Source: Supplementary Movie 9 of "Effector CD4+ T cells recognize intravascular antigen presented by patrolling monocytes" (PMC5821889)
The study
The authors use intravital multiphoton microscopy of the kidney in living, anaesthetised mice to film immune cells within the capillaries of glomeruli, and ask how CD4+ T cells might meet antigen there. Antigen is shown to these T cells on MHCII, which several kinds of circulating leukocyte, including B cells, can carry.

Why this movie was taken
It looks at B cells, one candidate MHCII-bearing cell type. B cells are labelled in vivo with intravenous anti-B220-PE antibody (red). Blue is most likely the vascular label Qtracker 655, as in the paper's similar movies; this movie's own legend was not available. The mouse is probably an uninflamed C57BL/6 with a previously ligated (hydronephrotic) kidney, but this is not stated for this movie. Single panel. Z-stacks were usually taken every 30 s; the printed clock runs from 0 to about 40 min. Scale bar 15 µm.

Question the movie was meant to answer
What, if anything, do B220-labelled cells do within the glomerular capillaries over time: are any present, do they stay or move, and for how long?

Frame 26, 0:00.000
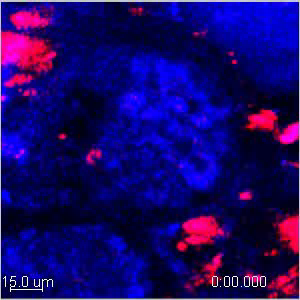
The glomerulus is a knot of capillaries that filters plasma across endothelium, basement membrane and podocytes into Bowman's space. Its capillaries also carry leukocytes: in other work, leukocytes arrest, stay and migrate there even without inflammation [PMC10909409], which gives patrolling CD4+ T cells a chance to meet MHCII-bearing cells. B cells carry MHCII, so the experiment asks whether cells bound by intravenous anti-B220-PE enter these loops and how long they stay.

At the start, Qtracker 655 in plasma fills the looped capillaries of a central tuft roughly 60–70 µm across, so the tuft is perfused. One side fills more dimly than the rest. Dark gaps within the loops could be blood cells excluding the tracer, or mesangium. B220-PE signal is sparse in the tuft: the best candidate is a curved, rim-like profile about 7–9 µm long at the edge of the dimmer side, a size and surface pattern that would suit a B cell. The compact body in the close-up is also about cell-sized, but lies beyond the filled loops, so its vessel is uncertain.

The largest bright masses, 15–25 µm across, lie around the tuft and exceed a single lymphocyte. Similar masses surround the glomerulus in the study's anti-CD4 movie, so they are unlikely to be specific to B cells; autofluorescent tubular material or phagocytes holding antibody are more probable. One frame cannot separate arrested cells from passing ones.

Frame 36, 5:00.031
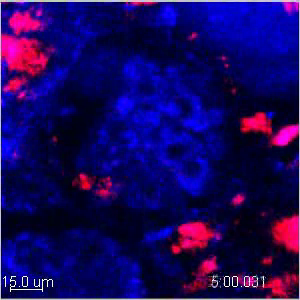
B220-labelled cells do enter the tuft, and some stop there for minutes while others stay only briefly. The rim-like profile at the tuft edge is gone by 0:30. At 1:00 a bright oval body of about 8 × 12 µm sits at the opposite margin, over weakly filled loops; it stays within about 2 µm through 2:30, lengthening to about 17 µm at 1:30, and is gone by 3:00. That dwell of at least 1.5 min is far longer than free flow through a capillary would allow, so this cell was probably held by adhesion or a tight lumen, then released.

At 4:00 two mottled, roughly cell-sized bodies lie at the tuft edge near where the first profile was. At 4:30 one is clear and the other is only a trace, and at 5:00 two bodies lie side by side again. The clearer one shifts by about 5–6 µm between frames, which suggests slow crawling or jostling in place, although replacement by other cells, or loss and return of focus, would look similar.

The large masses outside the tuft persist, favouring resident or autofluorescent material over passing cell clusters.

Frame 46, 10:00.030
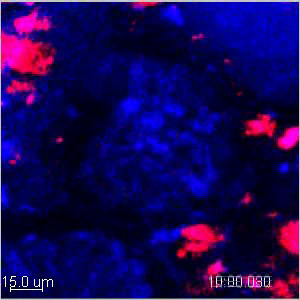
B220-labelled cells arrive at this side of the tuft in repeated bursts and leave within minutes, so traffic is brisk but nothing accumulates. At 5:30 the pair at the edge is joined by a third, smaller body; by 6:00 only one compact cell remains, about 6 µm further along. It stretches to roughly 8 × 12 µm and shifts about as far again by 6:30. At 7:00 a body is back at the 6:00 position, with a second, elongated one further along. If one cell persisted from 4:00, it stayed about 3 min, with shape change and slow to-and-fro movement that would fit intravascular crawling. Replacement by another cell is possible. Both are gone by 7:30.

At 8:00 three new bodies are present: a mottled one about 12 µm across, a streak deeper in the tuft, and a compact one at the lower edge. At 8:30 a broken string up to 28 µm long lies near the first, and a compact body sits about 7 µm from the last, so that cell may have held for 30 s. All are gone at 9:00. Another mottled body about 15 µm long appears only at 9:30. Strings and broken outlines would fit cells moving during the scan, and the short stays suggest weak adhesion or transient trapping.

By 10:00 the tuft holds no clear B220-positive cell.

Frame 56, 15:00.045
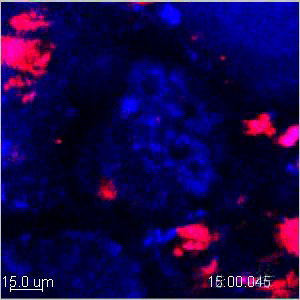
B220-labelled cells keep passing through this side of the tuft in brief bouts, and the largest shows a long, shaped column of label along one course. None is clear from 10:30 to 11:00, but at 11:30 a broken string about 14–20 µm long follows the margin beside an elongated body of roughly 6 × 14 µm. Both are gone by 12:00.

At 13:30 a mottled body about 12 µm across, large for one lymphocyte, sits further up the same side. At 14:00 two smaller, rim-like profiles lie there about 10 µm apart, perhaps two touching cells that separated. At 14:30 a bright, smooth body about 26 µm long and 7 µm wide runs along this side of the tuft. One lymphocyte would have to be strongly stretched to give that shape; cells in single file within a narrow capillary, or a cell moving during the scan, are simpler. It is gone by 15:00.

A faint rim-like cell appears at the lower edge at 14:30, while the long body is still present, and a brighter cell-sized body lies within about 4 µm of it at 15:00. That cell probably held there for 30 s, so it need not have come from the pair. Repeated use of this side suggests a shared capillary route with weak, reversible holding, and there is still no accumulation.

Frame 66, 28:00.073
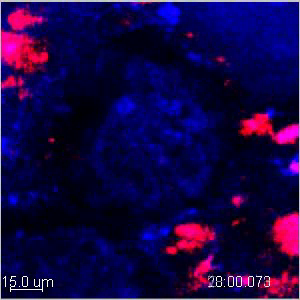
The tuft again carries several B cells at once, then clears. The printed digits overlap, but the 30 s frame spacing puts the end at 20:00. At 16:00 three bright, roughly 10–12 µm B220-labelled bodies are present: two along the usual margin and one on the opposite side of the tuft, so visits are not confined to one route. Two of them have likely forerunners at 15:30. A cell near the 15:00 site shuffles by about 5–7 µm per frame and may have stayed a minute, and the body at the lower edge lies within 2 µm of one seen at 15:30.

All three are gone at 16:30, leaving only faint specks, which is too quick for slow crawling over any distance and consistent with release into flow. Fainter, mottled profiles line the lower edge at 17:00, others appear at 17:30 with one inside the tuft, and one remains at 18:00. A compact body beside the well-filled loops at 18:30 is apparently about 8 µm away 30 s later and about 3–4 µm further at 19:30, which would fit crawling if it is one cell; its vessel is uncertain.

None remains at the end. The dwells are still short, and repeated clearance argues against stable retention.

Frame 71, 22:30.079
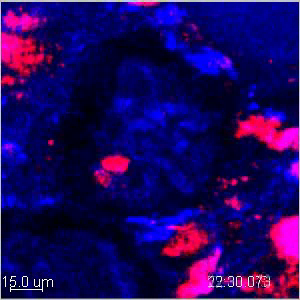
B220-labelled cells return to the tuft margin as a small group after a quiet spell, and one of them may have stopped. No clear B cell is present from 20:00 to 21:00. A faint, mottled profile about 6 µm long appears at the edge at 21:30, followed by three separate profiles 8–11 µm apart at 22:00. Two of these lie just beyond the well-filled loops, so their vessel is unsure. Their broken outlines would fit cells moving during the scan or only partly in the plane.

At 22:30 a smooth, bright oval of about 8 × 13 µm lies beside a smaller mottled body. The smaller body nearly overlies one of the 22:00 profiles, so that cell may have held for 30 s. The oval could be a slowed or deformed B cell, or two touching cells. The surrounding vessels and outside masses change shape together at 22:30, indicating a focal shift, so its brightness need not mean firmer arrest. Clustered arrival could reflect cells sharing a route or briefly obstructing one another.

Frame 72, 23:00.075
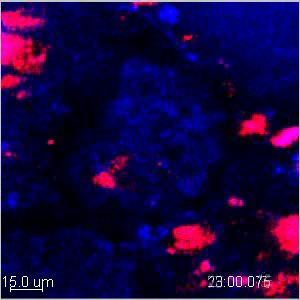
At least one B220-labelled cell now appears to be held at the tuft margin, with a second probably beside it. The smaller body sits within about 2 µm of its 22:30 position and is now compact, bright and about 10 µm long. If it is the cell first seen there at 22:00, it has stayed for about a minute, which points to adhesion or a tight lumen rather than free flow.

Where the smooth oval lay, only a mottled, oblique profile about 8–10 µm long remains. The oval cell could be leaving, deforming during the scan, or slipping out of the plane. It could also have moved about 9 µm into its neighbour's place, but two cells staying put is simpler.

The vessel below the tuft and the outside masses change outline together again, so a focal shift may explain much of the swap in brightness, and the thinner tracer signal there need not mean lost perfusion.

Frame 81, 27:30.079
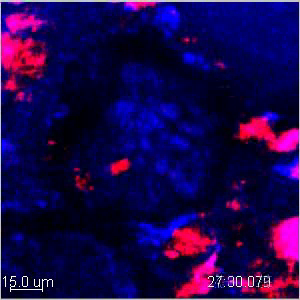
Two B220-labelled cells are held side by side in the tuft, then one leaves while its neighbour stays arrested. The upper cell is visible in every frame from 23:00 to 27:30, at first faint and mottled, and stays within about 3–4 µm, so it has probably been held for at least 4.5 min. Its rim-like label from 23:30 to 24:30 and its size, about 6 × 9 µm at the end, suit a surface-stained lymphocyte.

The lower neighbour stays in place to about 24:00, then shifts some 3–4 µm per 30 s toward the outer margin at 24:30 and 25:00, and is gone by 25:30. If it is the cell first seen at 22:00, it stayed about 3 min, and its slow move before leaving fits crawling, then detachment.

Traffic continues around them. A mottled profile appears deeper in the tuft only at 24:30, two more near the outer margin at 25:00, a streak about 18 µm long below the arrested cell only at 26:30, and a broken profile about 19 µm away at 27:30. Plasma flow therefore probably still carries cells through nearby vessels, favouring local adhesion or a tight lumen over general stasis.

The vessel below the tuft brightens as its surroundings change outline, probably a focal shift, yet the arrested cell holds its place.

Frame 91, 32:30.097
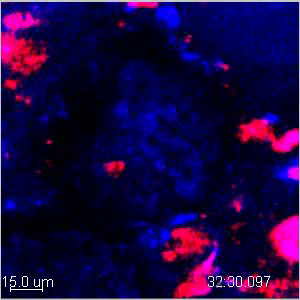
The arrested B220-labelled cell stays in the tuft while a bright column of label passes right beside it, so holding and transit go on side by side. At 30:30 a curved body about 23 µm long and 7 µm wide lies along this side of the tuft with its lower end touching the held cell, and it is gone at 31:00. It covers much of the course of the long body at 14:30, which points to the same capillary being used twice, either by cells in single file or by a cell moving during the scan.

The held cell is present in every frame to 32:30, extending its probable stay since 23:00 to about 9.5 min. It holds near its old site to 30:00, bending into a hook at 28:30. It then shifts about 5 µm toward the outer margin by 31:00, just as the column passes, and is back by about 3–4 µm at 32:30. Tissue drift explains little of this. The cell may have been nudged by its passing neighbours, or crawled while holding on through changing adhesions; replacement by another cell remains possible.

Other visits stay brief: a bright body about 13 µm long lies near the broken neighbour's site at 28:00 and is gone by 28:30, and scattered fragments appear at the upper tuft only at 30:00. Long retention is thus an exception, with no build-up.

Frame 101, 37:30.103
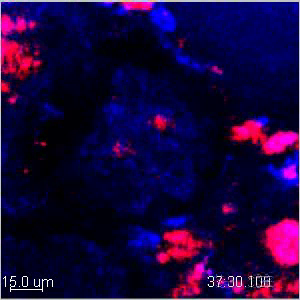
The tuft now holds two B220-labelled cells at once, one at its long-used site and one in an interior loop. The long-stay cell remains through 36:30, rounding and turning mottled but moving only about 4 µm relative to the drifting tissue. If it is one cell seen since 23:00, it has stayed about 13.5 min. At 37:00 only faint label is left there, trailing inward, and at 37:30 the site is empty while a fragmented profile lies roughly 9 µm further inside the tuft. The cell has probably detached and moved inward along its capillary, although a new arrival or a loss of focus could explain this.

Deep in the tuft, a rim-like cell about 7–9 µm across appears by 35:00 and holds within 2–3 µm to 37:30, at least 2.5 min. Adhesion or a tight lumen can therefore hold cells in interior loops too.

Brief visits go on around them. A faint profile appears higher on the margin side only at 34:00. At 36:00 further bodies appear in the upper tuft and one just beyond its lower margin, and all are gone 30 s later. At 37:00 a cluster of two or three rim-like bodies lies near that lower margin and is gone at 37:30. Such rapid clearance suggests that flow continues around the held cells.

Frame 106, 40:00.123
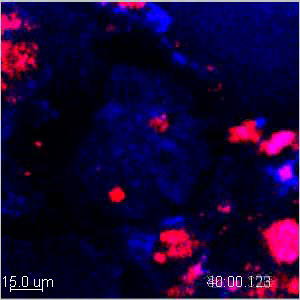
One B220-labelled cell remains held deep in the tuft while others come and go. It is present in every frame from 37:30 to 40:00, staying within about 3 µm relative to the drifting tissue, so its stay since 35:00 is now at least 5 min. Its label turns mottled and rim-like, as expected of surface B220 on a living lymphocyte that is shifting slightly in place. Adhesion or a tight lumen could hold it.

The fragmented profile at 37:30 is gone by 38:00. If it was the long-stay cell, flow probably carried it off soon after it moved inward, since slow crawling would not clear the view in 30 s; a different cell may instead have passed briefly.

At 40:00 a compact, round, roughly 7 µm cell appears near the tuft's lower margin, absent 30 s before. It is probably a new arrival, but one frame cannot show whether it stops.

Across the movie, B cells mostly visit briefly and a few stay for minutes. The tuft region shows about 1.1–1.2 cell-sized bodies per frame for the first 30 min and about 1.7 in the last ten, when two cells were held together for part of the time, so any build-up is small. No T cells are labelled, so antigen presentation remains untested here.

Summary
The glomerulus filters plasma through a knot of capillary loops, which also carry leukocytes. Here Qtracker 655 outlines a tuft that B220-labelled cells visited for 40 min, mostly on one dimly filled side. Early visits were short and often in groups. One cell held for at least 1.5 min (1:00–2:30), another for perhaps 3 min from 4:00; three bodies at 8:00 cleared by 9:00, and three bright cells at 16:00 had gone by 16:30. Long, narrow columns of label passed along one course at 14:30 and again at 30:30. After a quiet spell near 20:00–21:00, a group arrived at 22:00–22:30. Two cells then sat side by side; one crept outward and left by 25:30, while the other probably stayed from 23:00 to 36:30, shifting about 5 µm outward as the second column passed and then returning. Another held deep in the tuft from 35:00 to at least 40:00, while other cells appeared and cleared. This pattern fits occasional holding by adhesion or a tight lumen, with flow probably continuing nearby. The number of cells per frame rose only slightly in the last 10 min. The large masses outside the tuft moved only with the drifting tissue, and similar ones appear in the study's anti-CD4 movie, so they are poor candidates for passing B cells.

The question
The movie answers it partly. B220-labelled cells do appear in the tuft. Most are seen for one or a few 30 s frames, some stay 1–5 min, and one probably stays about 13.5 min. In other work on uninflamed glomeruli, neutrophils stayed about 3.5 min and monocytes about 17 min on average [PMC10909409], so these stays lie in a familiar range. The best evidence is the clearance from 16:00 to 16:30, the margin cell from 23:00 to 36:30 (seen at 32:30), and the deep cell from 35:00 to 40:00. Slow shifts and shape changes suggest crawling but do not prove it. Cell identity between frames, focal shifts and the exact vessel remain uncertain, especially at the outer margin; the deep cell is more securely within the tuft. One glomerulus cannot give typical dwell times, and antigen presentation to T cells is not tested.

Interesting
1. Cells repeatedly used one side of the tuft (0:00, 15:00, 22:30, 32:30, 40:00), and the long bodies at 14:30 and 30:30 share much of one curved course. A shared route, narrow segment or adhesive endothelium could explain this. I am fairly sure of the reuse, but not of its cause. Labelling endothelium, mapping lumen width and flow in 3D, and blocking integrins or their ligands would test it.

2. The long-stay cell moved outward just as a column of label passed beside it at 30:30, then came back by 33:00. It may have been nudged by passing cells, or probing the endothelium, rather than sitting wedged. I have low to moderate confidence, because replacement is possible. Faster volumes with sparse, genetically labelled B cells would separate these, and would also control for effects of the antibody and for other B220-positive cells, such as plasmacytoid dendritic cells.

3. Tracer signal in the tuft fell by more than half over the movie, but it fell by about as much in most tissue around it, steadily from the start. Tracer loss from plasma, or gradual loss of signal or focus, therefore explains it better than failing flow in this tuft, although a vessel just below stayed bright. The longer stays came late, yet they need not reflect slower local flow. Fresh tracer and red-cell velocity measurements would test this.

